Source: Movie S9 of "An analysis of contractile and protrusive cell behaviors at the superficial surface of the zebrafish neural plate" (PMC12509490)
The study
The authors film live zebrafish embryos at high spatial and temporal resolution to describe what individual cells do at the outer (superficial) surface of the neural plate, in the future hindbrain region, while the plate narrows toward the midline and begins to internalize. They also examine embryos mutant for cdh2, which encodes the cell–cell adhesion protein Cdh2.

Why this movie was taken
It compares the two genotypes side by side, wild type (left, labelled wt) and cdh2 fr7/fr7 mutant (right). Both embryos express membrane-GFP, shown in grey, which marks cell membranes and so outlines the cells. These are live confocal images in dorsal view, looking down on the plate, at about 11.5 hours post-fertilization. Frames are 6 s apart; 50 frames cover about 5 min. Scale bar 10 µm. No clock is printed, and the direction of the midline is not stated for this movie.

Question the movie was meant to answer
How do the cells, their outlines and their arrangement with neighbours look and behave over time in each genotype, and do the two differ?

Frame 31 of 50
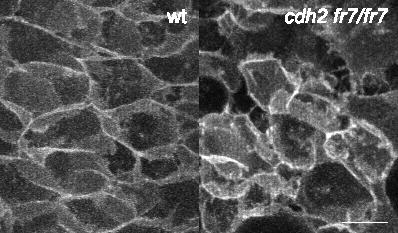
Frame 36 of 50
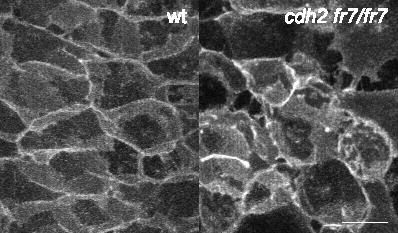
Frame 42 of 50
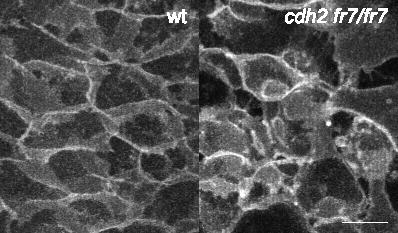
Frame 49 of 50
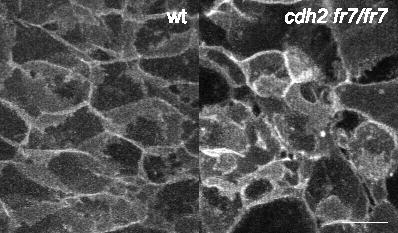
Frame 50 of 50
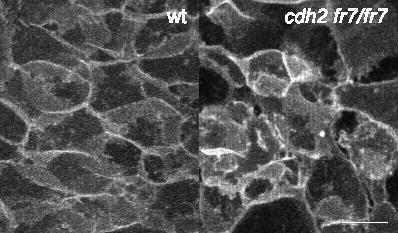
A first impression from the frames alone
A ruffling cell loses one corner attachment, rounds up, and then makes repeated small bleb-like lobes on the released side. Seen: the membrane gathers at one corner, a rimmed lobe forms (31-33), the corner withdraws (34-37) and the cell becomes nearly round. A dark gap opens, and small round lobes swell and crumple on that same side (about 38-50). Inference: release of one contact may switch this edge from ruffling to blebbing, as cortical tension acts on poorly supported membrane. The notes do not weigh mitotic rounding, early delamination or death, which also combine rounding, retraction and blebbing. The switch from one protrusion type to another at a known moment is the unusual part.

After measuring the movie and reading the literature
A loosely held mutant cell bulges before letting go
In one zebrafish embryo lacking an adhesion protein, a single neural plate cell pulled off its neighbour and made round bulges beside the new gap, but its largest bulge came before it let go, so this one event does not show that letting go started the bulging.

The tests that would settle this cannot be run: there is no actin, myosin or chromatin label, no cut contact, and only one event (1 cell, 1 mutant movie; 0 of 2 other movies opened repeat it). So cause and bleb identity are untested.

Cdh2 holds neural plate cells together, and the source paper shows more gaps without it. The question is whether one mutant cell, losing one attachment, changes from ruffling to blebbing.

Most of the described sequence is seen. The left corner is attached to frame 33. Over 34-36 the body withdraws and a bright speck stays behind to the last frame. The outline rounds, axis ratio about 1.17 to 1.07, and shrinks, about 130 to 112 um2. A dark gap opens from almost nothing to over 10 um2. Two clear lobes, and a third less certain, appear on that side. Focus measure, brightness and drift show no step.

The order is not as claimed. In frames 29-31, with the corner attached, the same edge moves outward about 2 um in 12 s and makes the largest lobe of the series, nearly 5 um across. It retracts 3.1 um in 30 s, and the corner comes off meanwhile. The first lobe after release moves at a similar rate: 1.8-2.4 um in 12 s in both periods, one of three rows being faster afterwards. Rounding and smoothing of the rim also start before release.

Three measurements go the other way. Large lobes are more frequent after release, 2 or 3 in about 100 s against 1 in about 200 s. The rim dims on the released side only. And of three lobes measured, only the first post-release one clearly brightens as it collapses, as a bleb would; the pre-release lobe has a bright rim and could be a fold. A promoting effect of release therefore stays open at about 0.20.

My reading, an inference at 0.45, is that bulging was already under way and release was incidental to it. Early death is not excluded, since the film ends 1.5 min later. Division is unlikely: dividing cells in the other mutant film are smooth spheres. A bright patch over the lower half from frame 36 warns that some rounding may be a change of level.

Figure 6J appears to show this cell before the event. The nearest paper opened describes zebrafish progenitors alternating blebs and actin-rich protrusions. What remains new is one instance timed against loss of a contact.

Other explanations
(a) Release switches or promotes blebbing on that side (first reader): for, 2-3 lobes in 100 s after against 1 in 200 s before, the clearest bleb-like brightness cycle after release, and dimming of the released rim only. Against, the earlier, larger, similarly fast lobe and changes that begin before release. 0.20.
(b) Early death or extrusion: for, rounding, shrinking outline, lobes, gap. Against, no fragmentation in the 1.5 min after release; a dark nucleus-like centre is visible to about frame 36 and partly after. No chromatin label. 0.12.
(c) Mitotic rounding: against, outline shrinks and interior is mottled; rounding and dividing mutant cells in S10 are smooth dark spheres. 0.02.
(d) Change of level, or neighbouring or overlying membrane entering the section: for, a bright straight-edged patch covers the lower half from frame 36 and the outline shrinks. Against, stable global focus measure and a growing gap. 0.13.
(e) Actin-driven ruffles or folds seen edge-on: for, bright rim of the first lobe and the actin-rich protrusions of S10 mutant cells. Against, round outlines and a neck at 39-40. 0.08.

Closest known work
Nearest opened: PMC5010735 (passages) - zebrafish mesendoderm progenitors alternate blebs and actin-rich protrusions. Same: both protrusion types in one zebrafish progenitor type. Differs: migrating mesendoderm, no contact rupture. Left as new: one instance in a cdh2 mutant neural plate cell, timed against loss of a contact.
PMC2994655 (opened, passages): weaker membrane-cortex attachment raises blebbing at the expense of other protrusions. Differs in tissue and cause.
PMC4328143 (opened, passages): progenitors bleb; raised contractility makes stable-bleb cells, E-cadherin dispensable.
PMC9337749 (opened, passages; review): bleb phases, rapid growth, adhesion as a factor in protrusion type.
PMC12273642 (opened, passages): Hoxb-controlled blebbing in ingressing mesendoderm.
PMC6372647 (opened, passages): same mutant and region; constriction defect; no bleb passage except the drug blebbistatin.
PMC12509490 (opened; source): gaps and protrusions only.
PMC7588466 (search abstract only, not opened): E-cadherin limits where germ cells bleb.

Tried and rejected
Polar tracing after frame 38 skips the lobes and was not used for shape. Fixed-line kymographs are confounded by drift and the neighbour's membrane, so edges were read per row with drift measured separately. The brightest-pixel edge in a check also jumps at 29-30 but can hop between membranes. The small cell at upper centre of the mutant half forms and loses rounded outlines, but may be a cell top passing through focus, so it is not counted. My earlier statements that speed was 'the same' and that lobes in general dim when expanded were too strong: one of three rows is faster after release, and 1 of 3 lobes shows the brightness pattern.

